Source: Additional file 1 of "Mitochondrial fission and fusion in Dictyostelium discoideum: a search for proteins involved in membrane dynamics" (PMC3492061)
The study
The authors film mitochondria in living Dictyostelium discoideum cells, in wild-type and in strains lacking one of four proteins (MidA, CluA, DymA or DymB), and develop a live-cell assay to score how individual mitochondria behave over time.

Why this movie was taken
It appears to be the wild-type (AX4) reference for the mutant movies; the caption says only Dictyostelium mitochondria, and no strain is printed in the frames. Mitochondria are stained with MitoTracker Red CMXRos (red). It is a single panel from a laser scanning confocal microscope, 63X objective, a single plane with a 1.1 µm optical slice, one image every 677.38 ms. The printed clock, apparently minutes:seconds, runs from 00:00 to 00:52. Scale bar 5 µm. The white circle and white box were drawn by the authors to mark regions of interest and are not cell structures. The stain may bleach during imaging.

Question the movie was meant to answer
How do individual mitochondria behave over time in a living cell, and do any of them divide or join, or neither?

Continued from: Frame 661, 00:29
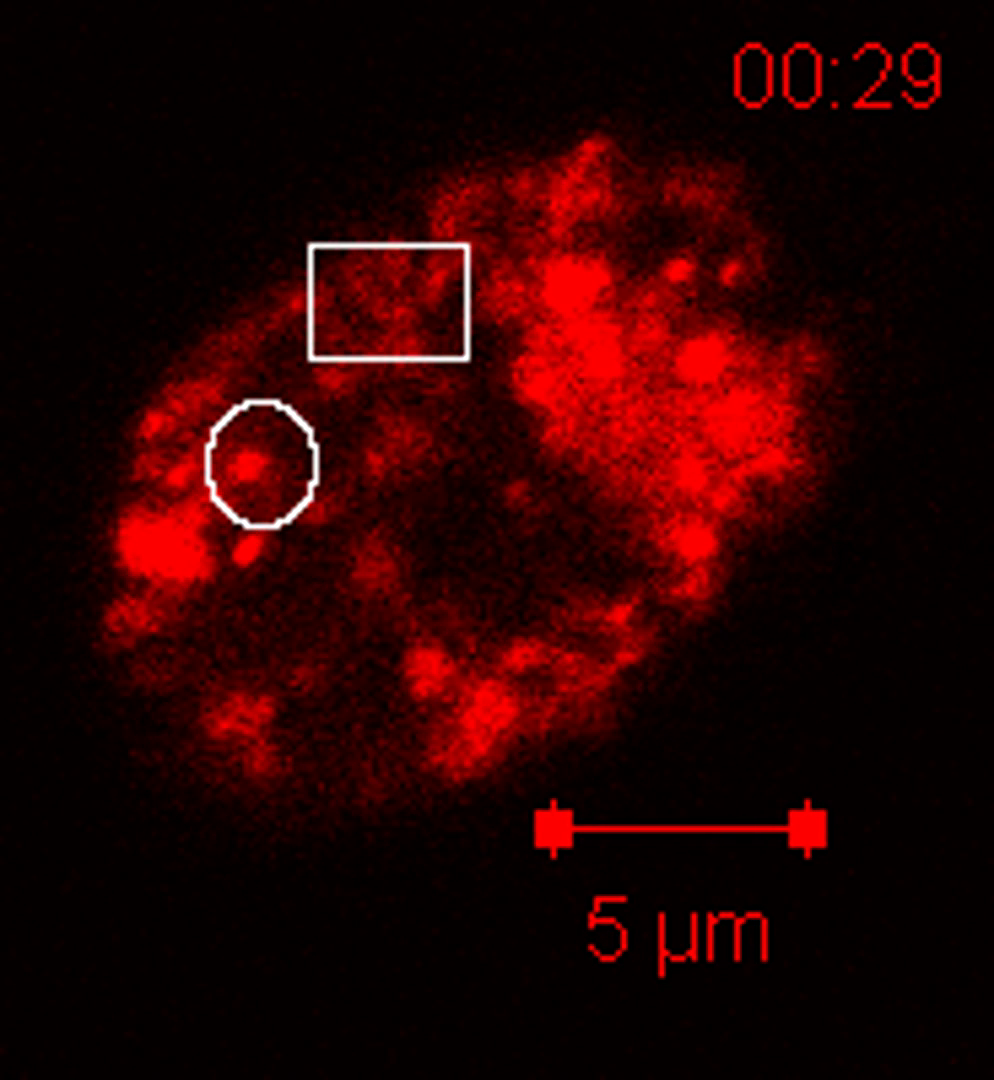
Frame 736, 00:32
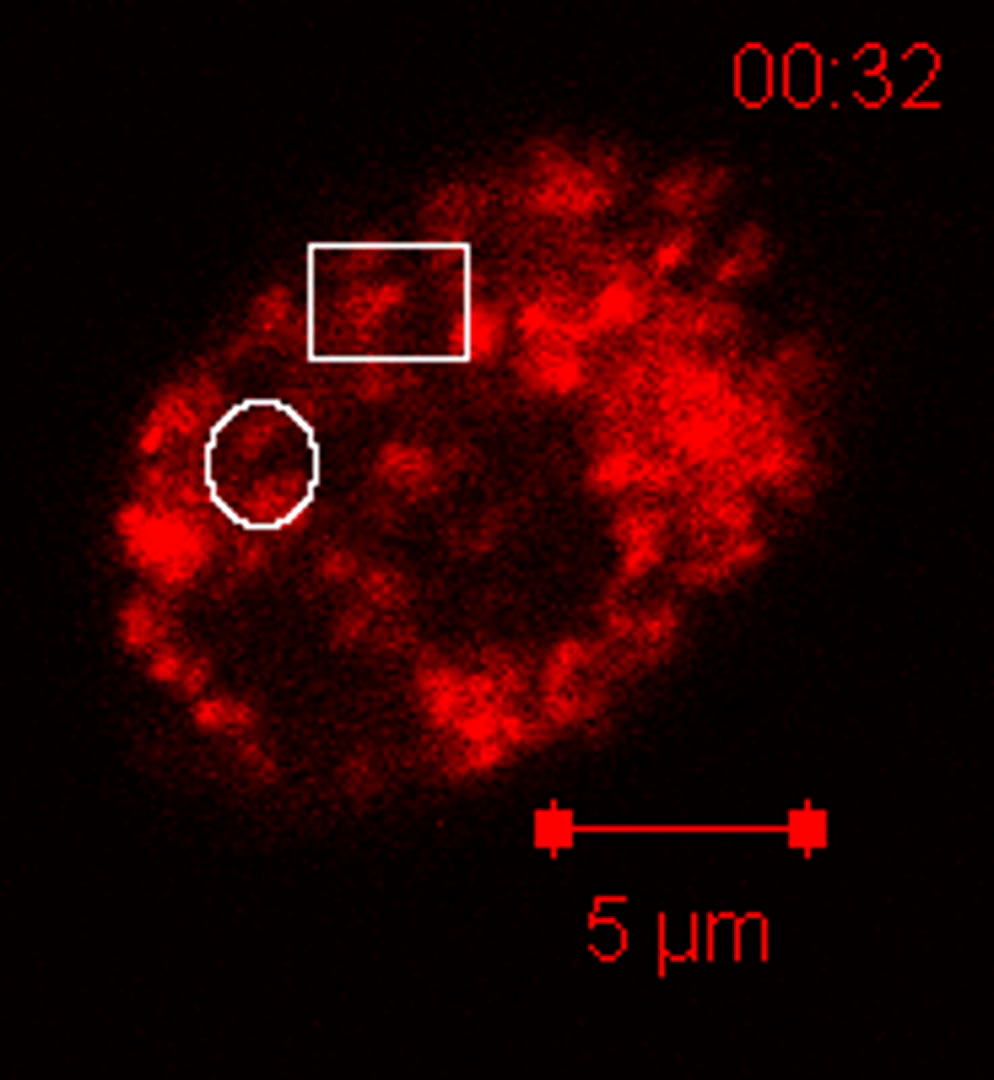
The crowd facing the interior loosens: its inner edge draws back about 1 µm as dark gaps open, reversing the earlier spread and supporting packing rather than fusion. By 00:30 a mitochondrion about 1 µm across separates from the crowd near the box and drifts roughly 0.5 µm toward it, remaining distinct through 00:32. No narrowing neck is seen, so a packed mitochondrion slipping free is likelier than fission.

An interior mitochondrion brightens at 00:31, resolves into two bodies about 1.1 µm apart, then appears single again by 00:32. Fission and refusion that fast is possible, but overlapping neighbours explain it equally well. In the box, a faint rod about 1.3 µm long persists for several scans without dividing, then looks shorter, perhaps tilting.

The circle's round mitochondrion vanishes by 00:30 while another enters from its lower edge, then broadens and dims. The small mitochondrion directly below the circle disappears by late 00:30, probably leaving focus. At the lower margin, the upper mitochondrion blends into its neighbours again.

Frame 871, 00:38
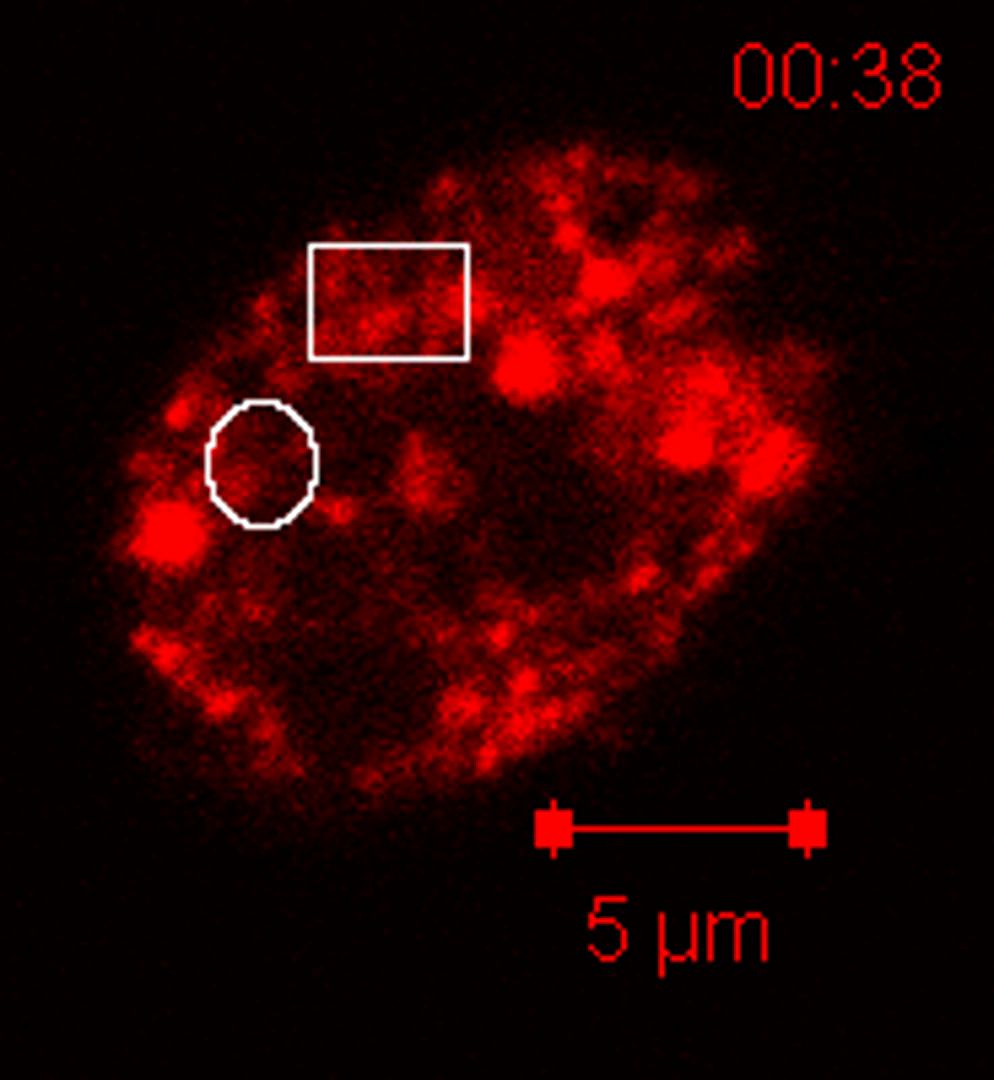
The crowd beside the box yields a probable fusion. At 00:34 two mitochondria there have centres about 1.3 µm apart; they close in, and by 00:35 one slanted rod about 1.8 µm long spans their positions. From 00:36 it shortens and rounds to a single body about 1.2 µm across, as a newly joined pair would. The joined body covers about the same stained area as the two before it, so neither partner simply left the slice. It drifts about 0.5 µm yet stays whole to 00:38, longer than the one-scan touches this group discards (PMC4801864). Its core is saturated, though, so a boundary between two tightly pressed mitochondria could still be hidden.

Opposite the circle, the big crowd loosens into two round bodies with centres about 1.7 µm apart. No single parent can be traced, so unpacking is likelier than fission. The mass at the lower margin likewise breaks into beads.

Below the circle, a small mitochondrion enters at 00:34 and drifts about 0.8 µm inward without dividing (roughly 0.2 µm/s). The interior mitochondrion brightens, nearly vanishes, then signal returns nearby with a projection at 00:38, consistent with focal passage.

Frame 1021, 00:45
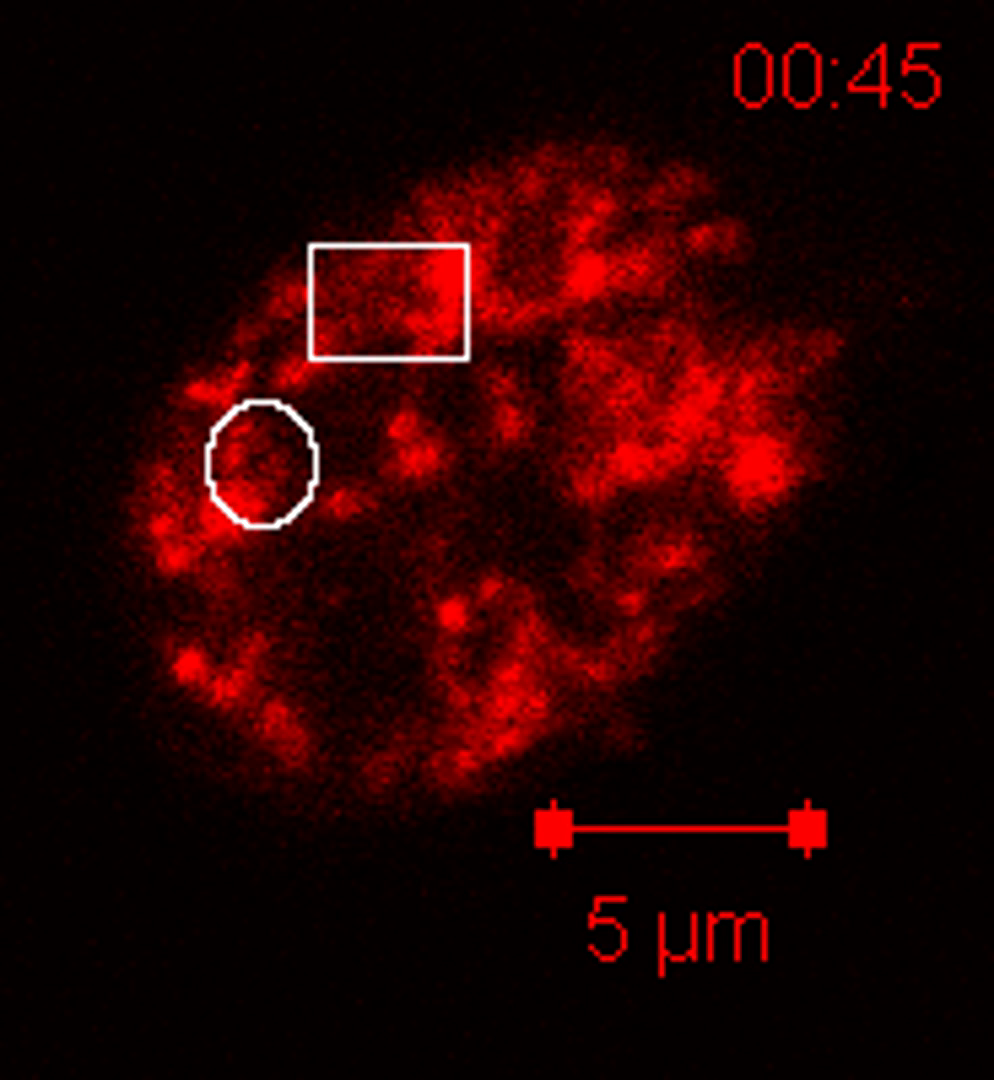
The probable fusion beside the box never splits back into a recognizable pair, but it stops being a reliable trace. Its round body appears to stretch to about 1.8 µm at 00:39, perhaps because a neighbour touches it, and within about two scans is back to 1.2 µm with roughly 40% less stained area than at 00:38. No second half can be followed, so a piece may have left the slice or the whole may have tilted. At about 00:42 it seems linked through a smaller body to an upper-crowd mitochondrion. By 00:44 a dark gap separates them, so this new link was probably contact. What may be the same body is now a slanted rod about 1.2 µm long. By 00:45 only a dimmer mitochondrion lies about 0.9 µm farther inward, consistent with transport and tilting out of the slice.

A small mitochondrion near the lower crowd stays nearly in place, undivided, from 00:42 to 00:45, again arguing against uniform flow. The interior mitochondrion nearer the circle shrinks, re-expands and becomes two touching lobes, centres about 0.7 µm apart. This is a new fission candidate, though overlapping neighbours fit too.

Opposite the circle, one of the two round bodies blurs into the crowd as it spreads inward, probably by repacking. The bright body at the margin beside the circle gives way to small patches, without traceable division.

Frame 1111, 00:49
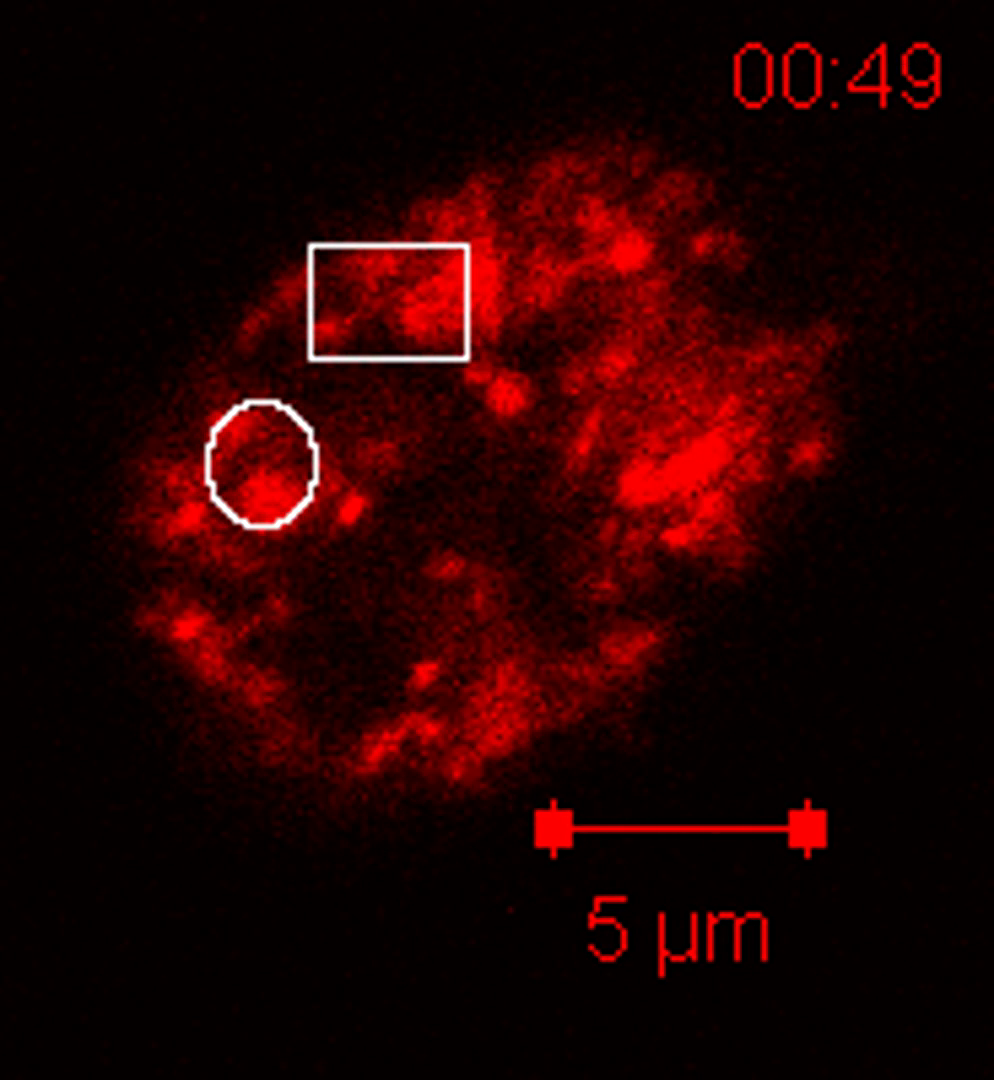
The mitochondrion inward of the box supplies another fission candidate that cannot be proved. Elongated and dim at 00:45, it gives way in one scan to a bright round body and a smaller one toward the box, centres about 1.0-1.1 µm apart, with no narrowing neck seen. The small one fades by 00:47. The round one drifts about 0.8 µm toward the box, and by 00:49 a small body touches it again. Two neighbours crossing the slice independently explain this as well as division does.

The two-lobed fission candidate nearer the circle loses its lobes at about 00:46 without parting. As it dims, a faint stained strand, nearly 2 µm long, runs from it to the small mitochondrion beside the circle and is still traceable at about 00:48. It may be a thin tubule joining the two or a dim mitochondrion lying between them just out of focus. The small mitochondrion brightens, holds its place and stays whole.

Opposite the circle, a round mitochondrion becomes distinct late in 00:46 and persists beside the crowd. In the last scan, it and a stained neighbour about 1.6 µm away give way to one slanted body about 2.4 µm long. This is a new fusion candidate, but dense packing could look identical.

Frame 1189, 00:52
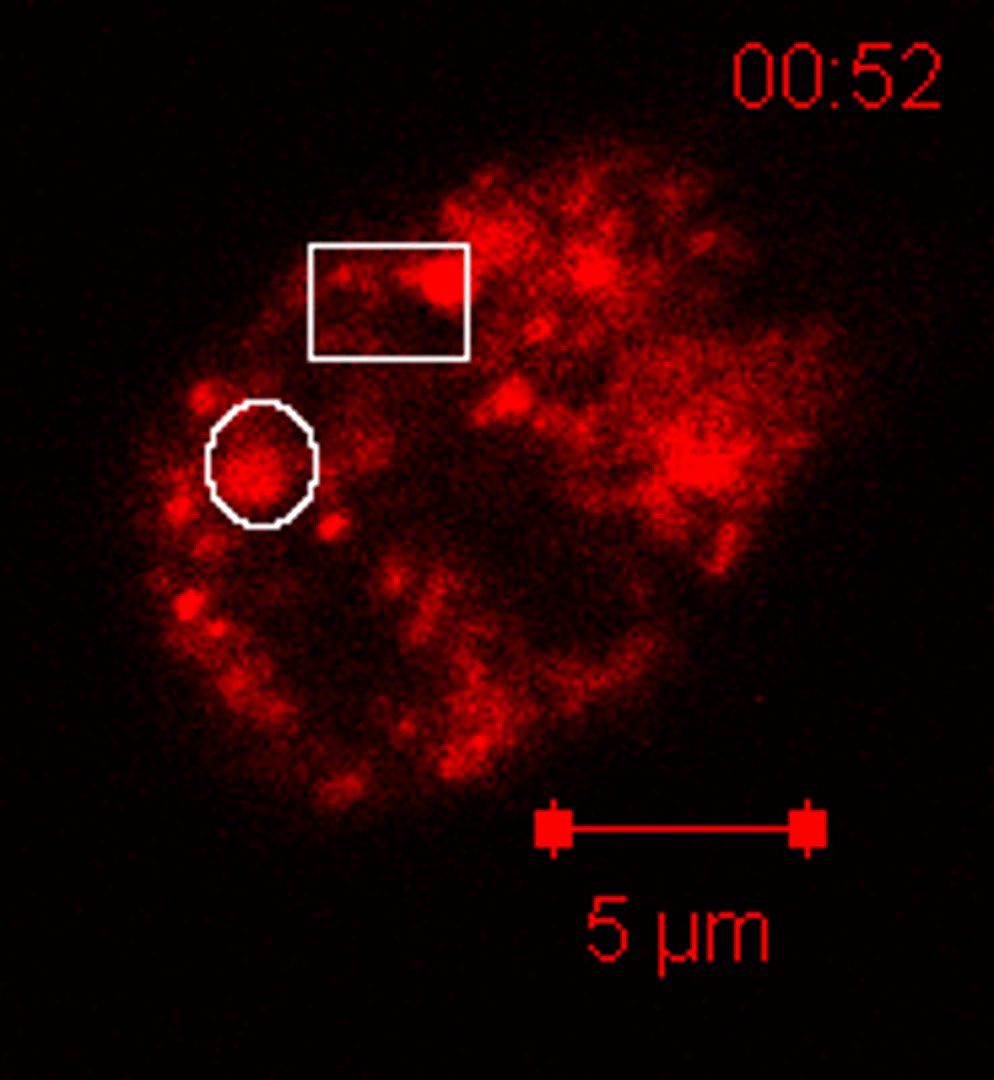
The circle ends with a well-supported fusion candidate that runs out of time. At 00:50 a curved upper streak lies over a separate stained body; the streak shrinks as the lower body moves up toward it, and by 00:51 one round mitochondrion about 1.2 µm across remains. Its stained area and signal match those of streak and body together, so the streak probably did not just leave focus. Joining fits, and so would a single bent rod rounding up with its middle out of the slice. The body stays whole to 00:52, only a few scans.

The small mitochondrion beside the circle shows why caution is needed: it fades after 00:50, and what is probably the same body returns at 00:52 about 0.3 µm away. Leaving the slice can therefore mimic loss by fusion, and returning can mimic birth by fission.

In the box, the broad mass gives way to a round mitochondrion about 1 µm across that stays whole, probably by unpacking from its neighbour. The mitochondrion inward of the box loses its small partner by 00:50. Another body appears about 1.1 µm away at 00:52 without visible pinching, probably entering focus. Opposite the circle, the slanted fusion candidate rounds into a blurred patch and stays unresolved.

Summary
This living Dictyostelium cell maintains a population of mostly short, separate mitochondria, energized when they took up the dye, and rearranges them within seconds. At 00:00 crowded mitochondria form large masses beside the box and circle and at the opposite end, with smaller bodies along the lower margin. The mass between box and circle breaks up from about 00:14, has lost half its signal by 00:20 and is no brighter than the cell average by about 00:33, while the opposite crowd loosens and repacks but persists to 00:52. Single mitochondria shift at roughly 0.2–0.6 µm/s while the cell outline changes little. Many touch and part, as at the lower margin (00:12–00:17) and beyond the box (00:18–00:24). Others lengthen, round up, brighten or fade, probably by turning or crossing the thin slice. One mitochondrion in the box probably divides at 00:09, and pairs probably join beside the box at 00:34–00:38 and in the circle at about 00:51; an earlier pair in the circle at 00:15–00:16 may join.

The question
Individual mitochondria move, turn and make reversible contacts, and a few probably divide or join. The best division is in the box: one body narrows to a waist at 00:08, is two at 00:09 with its total stain kept, and the two move from about 1.2 to 1.9 µm apart by 00:10 without rejoining. The best joinings are beside the box, where two bodies at 00:34 become one that shortens, rounds and stays whole to 00:38, and in the circle, where a streak and a body become one round mitochondrion by 00:51. In each, the joined body keeps the stained area of its two parts, so neither partner simply left focus. The circle's pair at 00:15–00:16 also merges with its stain kept, but fades within about a second. Later work from this group counts such events and discards pairs that return to their first state by the next scan; it finds about 0.8 divisions and 0.8 joinings per minute in wild-type cells (PMC4801864), so roughly one of each is expected here. In the authors' mutant movies the circle marks a fusion and the box a fission, which probably holds here too. None is proved, because one plane with saturated stain cannot show membranes or mixing of contents.

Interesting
1. Neighbouring mitochondria move differently, and one reverses at the box's edge (00:24–00:26). The independent motion is fairly certain, its cause is not visible here. In other wild-type cells, removing microtubules slows mitochondria by more than half and cuts division and joining by over 80%, while disrupting actin mainly reduces how many move (PMC4801864). Opposing motors are therefore a reasonable guess for the reversal. Film mitochondria with labelled microtubules and ask whether reversals follow a single track.

2. Mitochondria repeatedly touch for seconds and release (00:12–00:17, 00:18–00:24). These could be chance collisions, tethering, or brief fusion that exchanges contents. Contact is likely; exchange is a guess. Photoactivate a matrix-targeted fluorescent protein in one mitochondrion and ask whether it enters its partner, using fast volume imaging.

3. The crowd between box and circle disperses while the opposite crowd persists, so crowding may be controlled locally, perhaps by cytoskeletal anchoring or energy demand. Bleaching alone does not explain it: the whole cell fades steadily by about 40% by the end, yet relative to that average the opposite crowd stays constant and the crowd between box and circle drops by more than half, as the margin beside the circle grows relatively brighter to 00:20. Movement out of the plane or local loss of membrane potential could still contribute. Combine volume imaging of a potential-independent matrix marker with a reversible potential dye.

